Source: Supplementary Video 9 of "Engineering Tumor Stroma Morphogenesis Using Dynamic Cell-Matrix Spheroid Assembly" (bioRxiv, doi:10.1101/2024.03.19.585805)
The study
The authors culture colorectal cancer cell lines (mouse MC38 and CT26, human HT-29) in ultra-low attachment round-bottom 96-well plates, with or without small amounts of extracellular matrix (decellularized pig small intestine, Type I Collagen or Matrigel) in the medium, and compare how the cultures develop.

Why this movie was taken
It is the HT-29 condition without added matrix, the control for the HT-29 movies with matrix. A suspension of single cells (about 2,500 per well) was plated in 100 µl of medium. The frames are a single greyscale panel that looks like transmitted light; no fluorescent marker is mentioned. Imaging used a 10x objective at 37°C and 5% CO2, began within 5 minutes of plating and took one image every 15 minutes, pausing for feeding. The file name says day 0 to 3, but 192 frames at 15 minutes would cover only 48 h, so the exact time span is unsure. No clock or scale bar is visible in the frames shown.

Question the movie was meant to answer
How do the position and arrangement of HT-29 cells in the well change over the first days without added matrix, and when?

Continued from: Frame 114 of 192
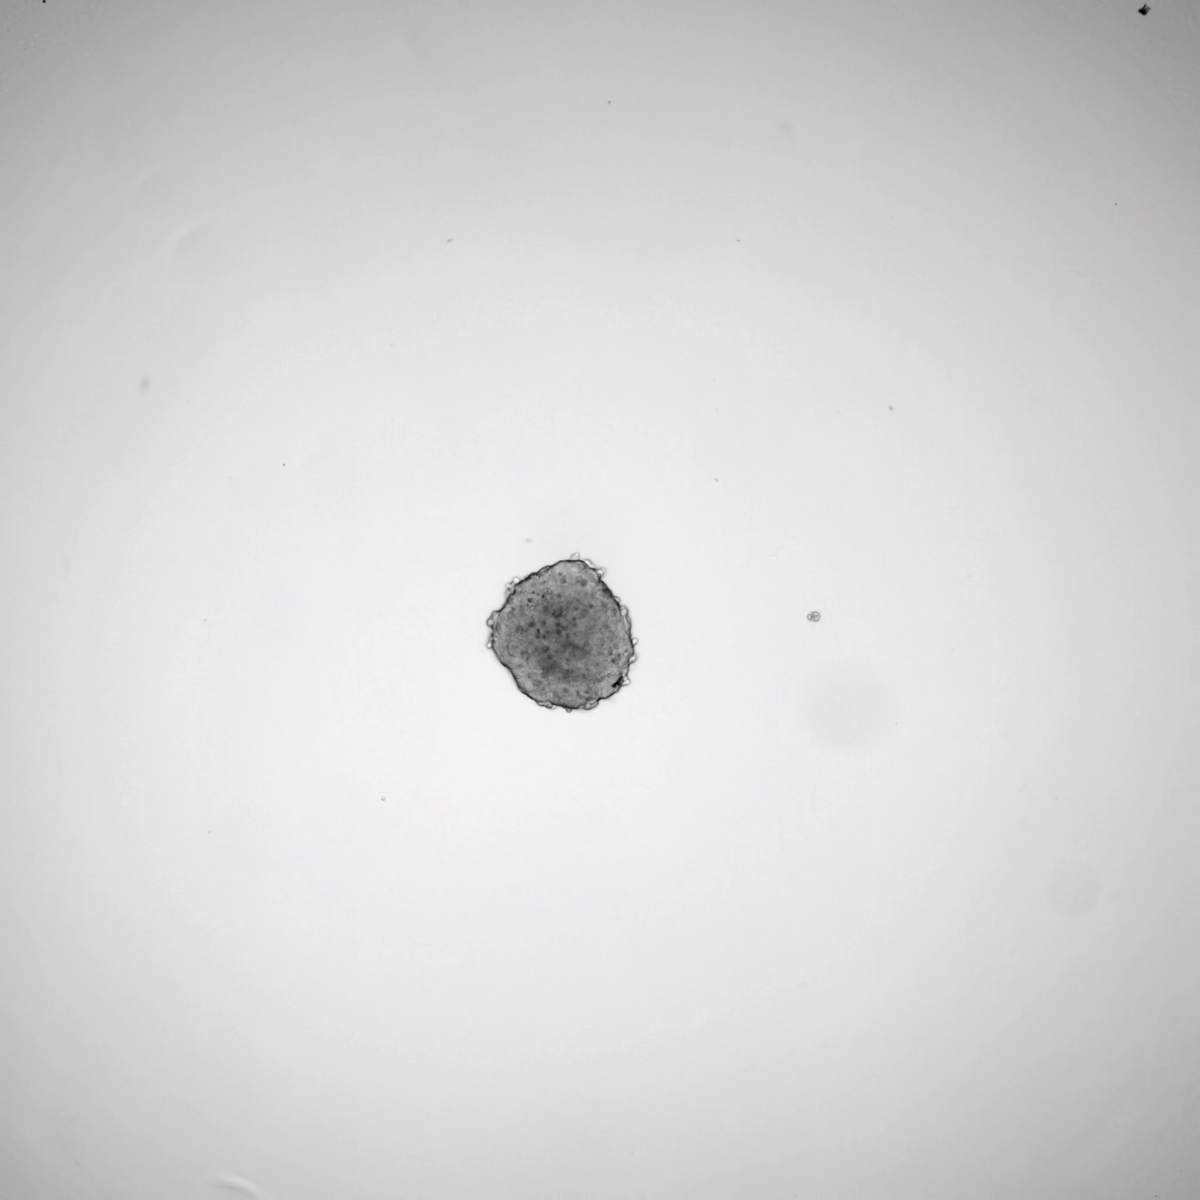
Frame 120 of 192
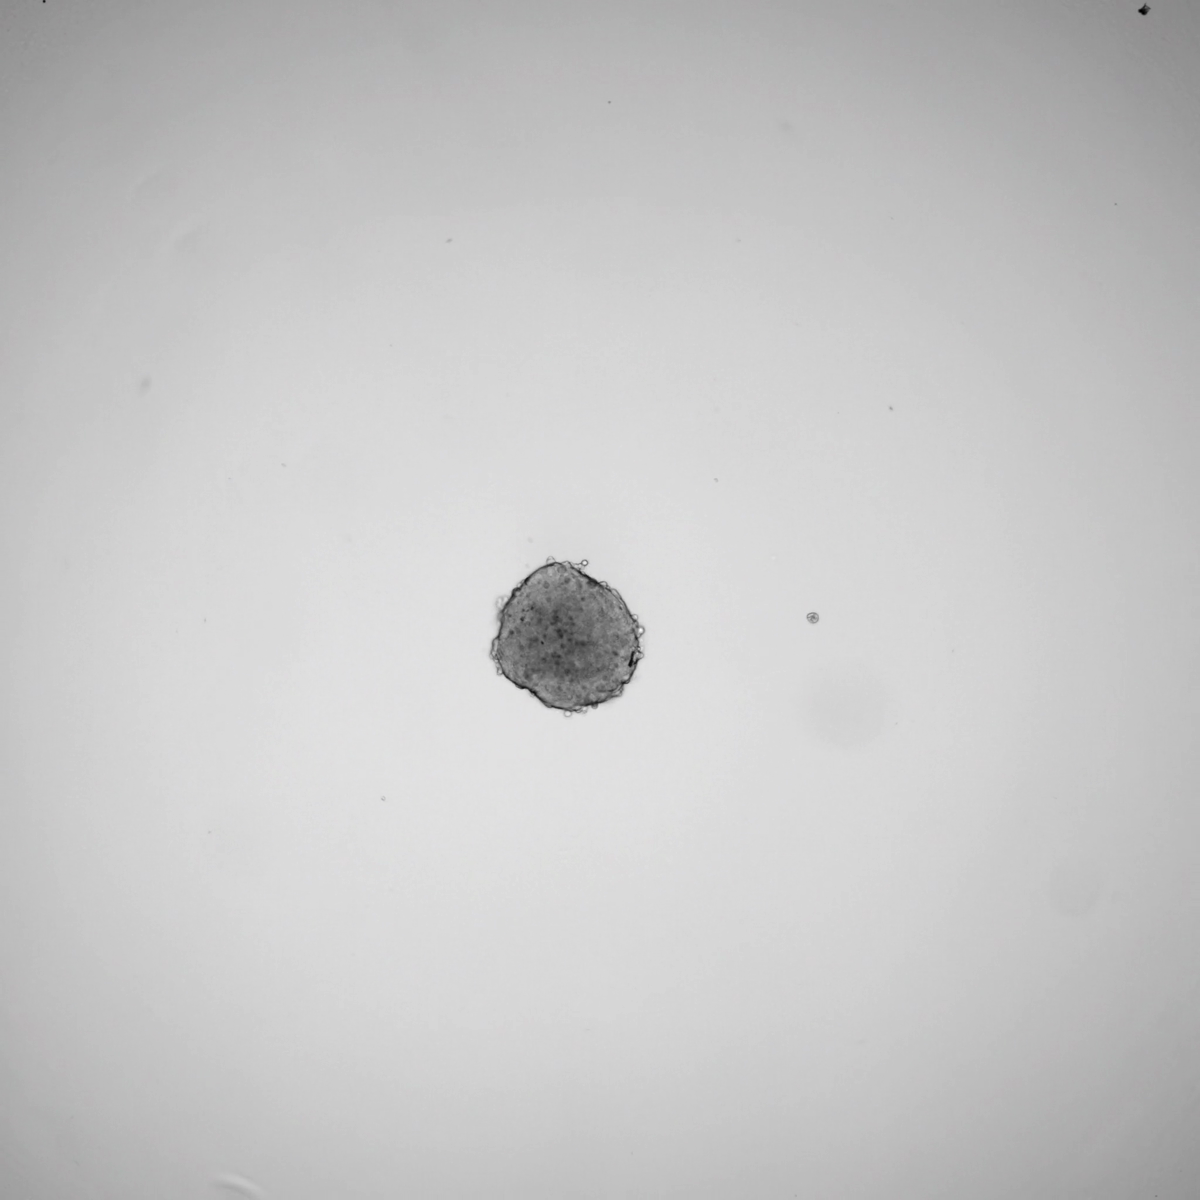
The HT-29 aggregate keeps its size while turning back as one body. Over a nominal 1.5 hours its width holds, and the dark rim spot, the angular corner and the notch on the opposite side all shift the same way round by about 20 degrees, undoing the abrupt turn of the previous interval. The turn comes in a few uneven steps with small reversals, so the mass is rocking about a resting position rather than rotating steadily. Weak fluid flow or resettling on the non-adhesive bottom is likely; collective cell movement against the surface is possible but less likely without matrix or firm attachment.

The surface stays restless within this stable shape. Round bodies on the rim change position and clarity from step to step, and beside the corner one comes to stand out beyond the edge. They could be blebs, poorly incorporated cells or cells being shed, but no clear release is visible. The dark rim spot, probably the debris caught early on, now lies slightly inside the edge as a slim streak, so surface cells are probably closing over it. The dark specks inside persist, so they were not a momentary focus effect, though their identity remains unknown. The isolated cell still stays apart, its side bulge now drawn into a round outline.

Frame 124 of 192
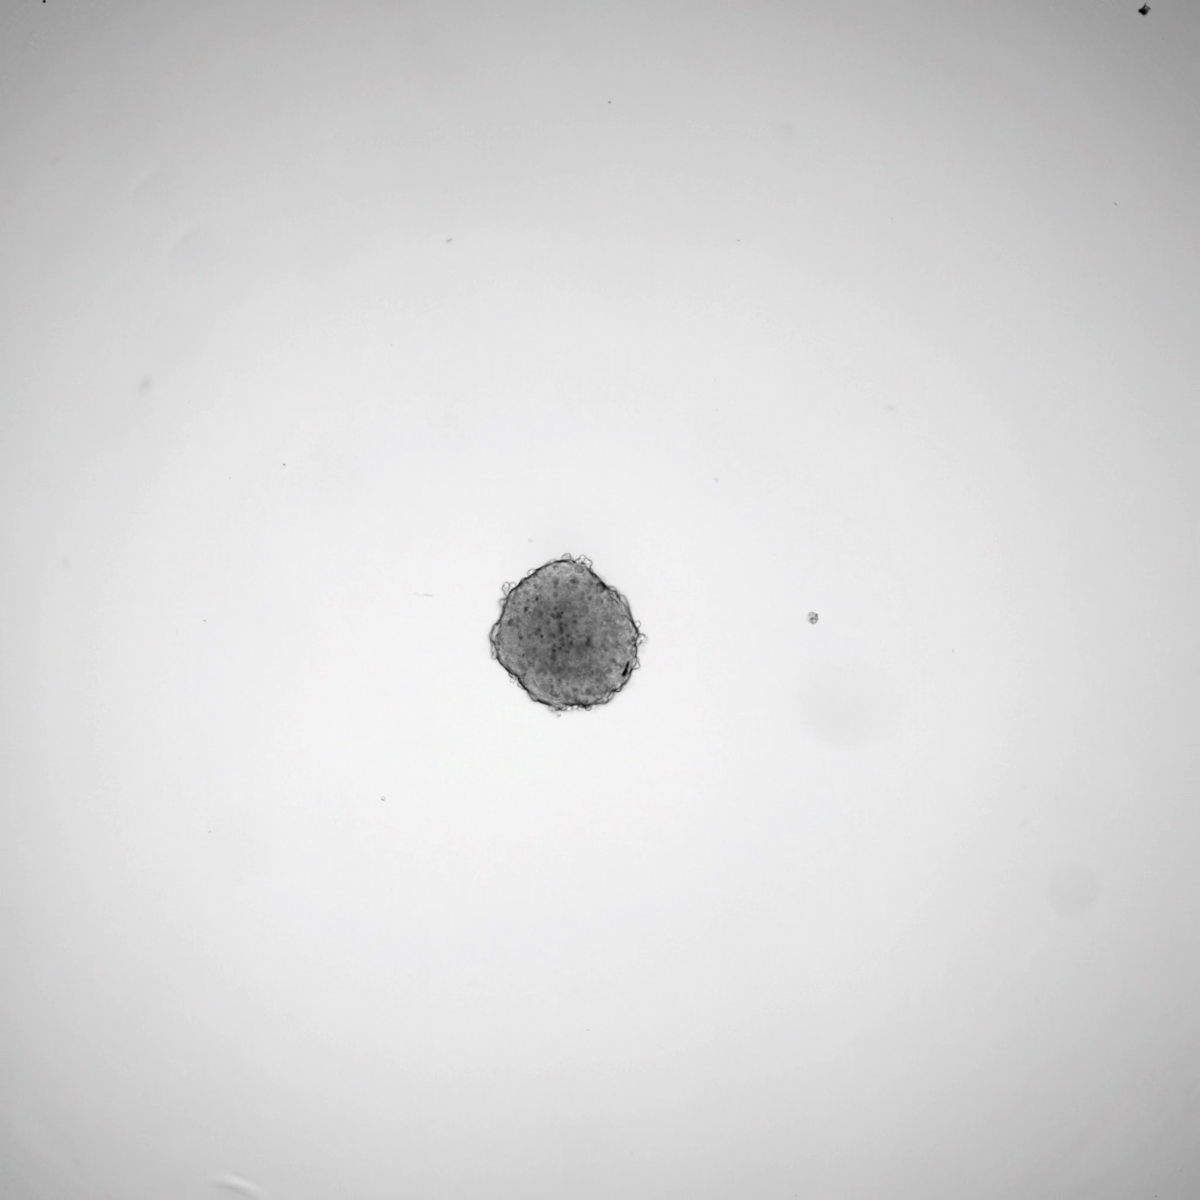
The HT-29 aggregate nearly holds its width over a nominal hour, widening by at most about 1 percent, while its surface keeps remodelling. The dark rim spot and corner turn by roughly ten degrees, mostly in the first 45 minutes, in the opposite direction to the preceding swing. The whole-body motion is therefore rocking of an unattached mass, without evidence of crawling.

The notch opposite the corner becomes shallower. Cortical tension and cell rearrangement may still be smoothing the rim locally, although a slight roll could hide the notch. The dark rim spot stays just beneath the edge, as expected if cells have closed over it.

The round body that stood out beside the corner draws back against the rim within the first step and stays in a small cluster there, so the frames show no shedding. On another stretch of rim, clear bodies become more prominent. Such rapid reversal of position fits blebs or loosely held surface cells, but cannot separate them.

The isolated cell becomes less evenly outlined and grainier inside, with no size change beyond its step-to-step variation. Blebbing, internal change or rotation could explain this, and it remains unattached.

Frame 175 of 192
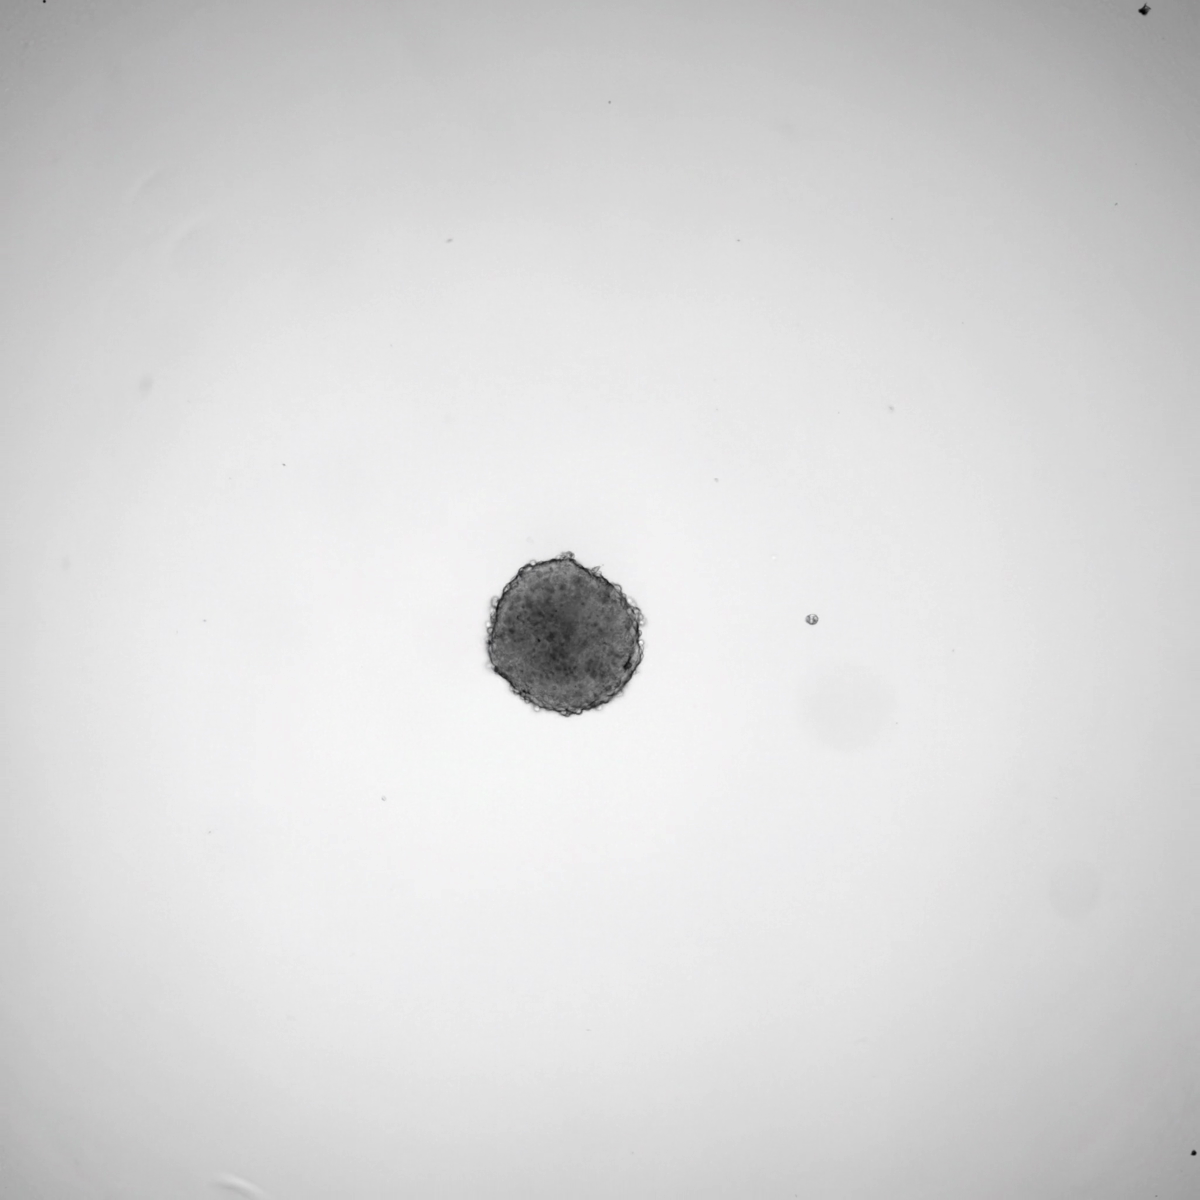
The HT-29 aggregate is now enlarging, so the plateau has given way to slow net growth. Over a nominal 12.75 hours its width rises by about 5 percent and its projected area by about a tenth, gradually across the whole interval, while its outline becomes rounder and its interior much darker under similar illumination. Dark and wider together suggest a thicker mass, most simply because cells are dividing while cadherin adhesion and cortical tension keep it compact. Swelling or a slight roll could contribute. HT-29 cells double in about 26 hours in ordinary culture [PMC2361533], more than this width alone would imply, but an aggregate that is also thickening may be gaining more volume than its outline shows. In mammary lines, aggregates were likewise discs at 24 hours and spheres at 48 [PMC6361217].

Small clear bodies now bead more of the rim, so surface cells or blebs are not being cleared, whatever happens to individual ones. The interior specks blur into a darker centre; greater thickness explains this without core death. The dark spot beneath the rim ends near its earlier position, so there is little net turn. The isolated cell remains compact, uneven inside and apart.

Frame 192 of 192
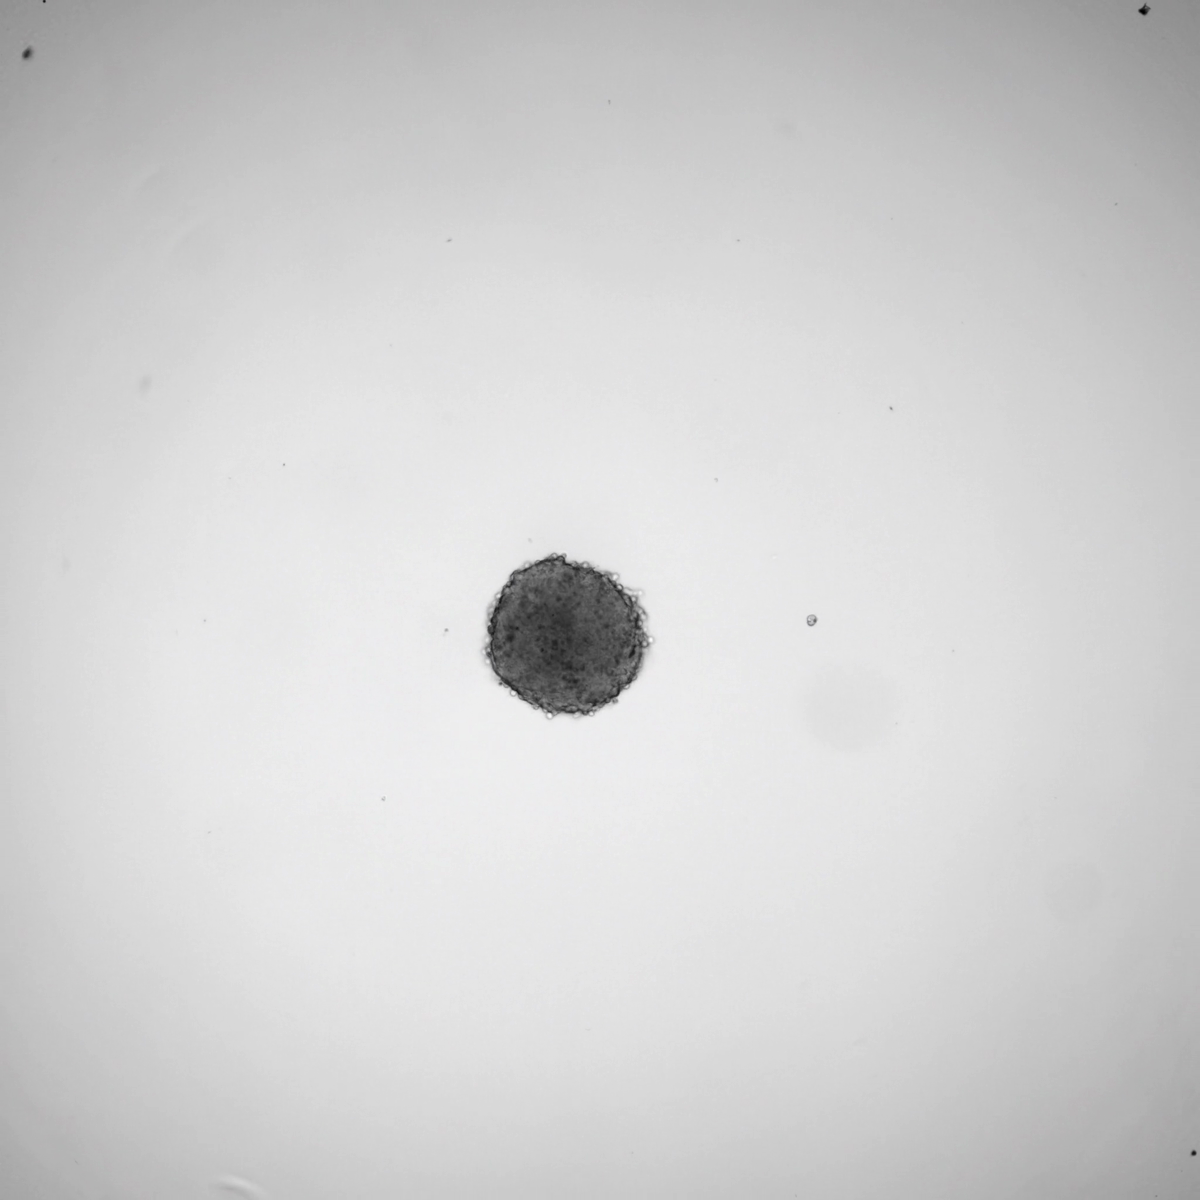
The HT-29 aggregate ends as a single compact, nearly round spheroid that is still growing. Over a nominal 4.25 hours its width rises by about 3 percent and its projected area by about 6 percent, in small steady gains, so growth is at least as fast as in the preceding interval. The interior also darkens relative to the surrounding medium, more than dimmer illumination can explain, which fits continued thickening through cell division, although denser packing could add to it. The remaining notch on its rim becomes shallower, so cortical tension and cell rearrangement are probably still smoothing the surface, though a slight roll could contribute.

Clear round bodies bead the rim, and one projects further out. They may be blebs or loosely attached surface cells. A small dark particle appears beside the rim about midway and later lies farther away; it could be shed debris or material drifting past.

The isolated cell remains compact and unattached. Without added matrix, gravity gathered these cells within the first hour, whereas compaction and rounding took about a day.

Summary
HT-29 cells without added matrix assemble in two steps: gravity gathers them passively, then cell-cell adhesion and contractility probably turn the pile into tissue. Times are nominal and could be longer if feeding pauses were skipped. Scattered round cells form a broad sheet within 15 minutes and a crowded disc by about 1 h, too fast for crawling. From about 1 to 7 h the disc retracts, opens holes and tears at its rim, as expected if E-cadherin contacts and actomyosin tension pull neighbours together unevenly. Between 7 and 11 h projected area falls by a further 44 percent, and the last hole closes at about 9.5 to 10 h. Contraction then slows, cell outlines merge and the centre darkens. Late stragglers arrive as ready-made small groups: a chain docks on the rim at about 14.5 h, and a clump of about three cells nears it at about 19 h and has probably joined. By about 23 h the torn-edge lobe is largely absorbed into a compact, still angular aggregate. Its outline is smallest at about 25 h while it rocks back and forth as one unattached body, then slowly enlarges; by the end its area is about a quarter larger, and it is rounder and steadily darker, consistent with growth and thickening. This order of aggregation, compaction and growth matches that described in mammary lines [PMC6361217]. No molecule was labelled, so the adhesion and tension mechanism is inferred.

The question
The cells move from scattered positions over the bowl to one disc within the first hour (frames 1 to 5). They then rearrange from a loose, holed sheet (frames 20 and 29) into a compact aggregate (frames 46 and 70), and contraction has largely finished by frame 94, about 23 h. The outline continues to round until frame 192, with slow enlargement from roughly frame 105 onward. The movie answers position and order clearly. It answers timing and three-dimensional arrangement only partly, because the true time span is uncertain and a projected view cannot count cell layers. In the matched Matrigel movie a central mass also forms, but dozens of small clusters stay outside it to the end, whereas here nearly every cell joins one body. One well per condition cannot show variability.

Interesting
First, the sheet opens holes and peels off a linked strand before it closes up as a whole (frames 20 to 46). Local tension may outpace whole-sheet contraction. I am fairly confident of the tearing, less so of its cause. E-cadherin and myosin imaging, with blebbistatin or E-cadherin-blocking antibody, would test it.

Second, clear round bodies persist on the rim after the interior compacts, and they bead more of it at the end than at frame 94. They could be blebs, dying cells or poorly adherent cells; their presence is clear, their identity is not. Membrane dye, a caspase reporter and E-cadherin staining would separate these.

Third, outside groups can merge quickly once they arrive: the docked chain loses its separate outline within one 15-minute step (frames 58 to 60), yet one isolated body never arrives. That body looks double at frame 29, single from about frame 35, and bulges at one side around frames 105 to 114, but never expands into a group. Isolated cells may fail to multiply without contact or anchorage, but it is one example and weak evidence. Tracking many single cells with cell-cycle and viability reporters would test it.

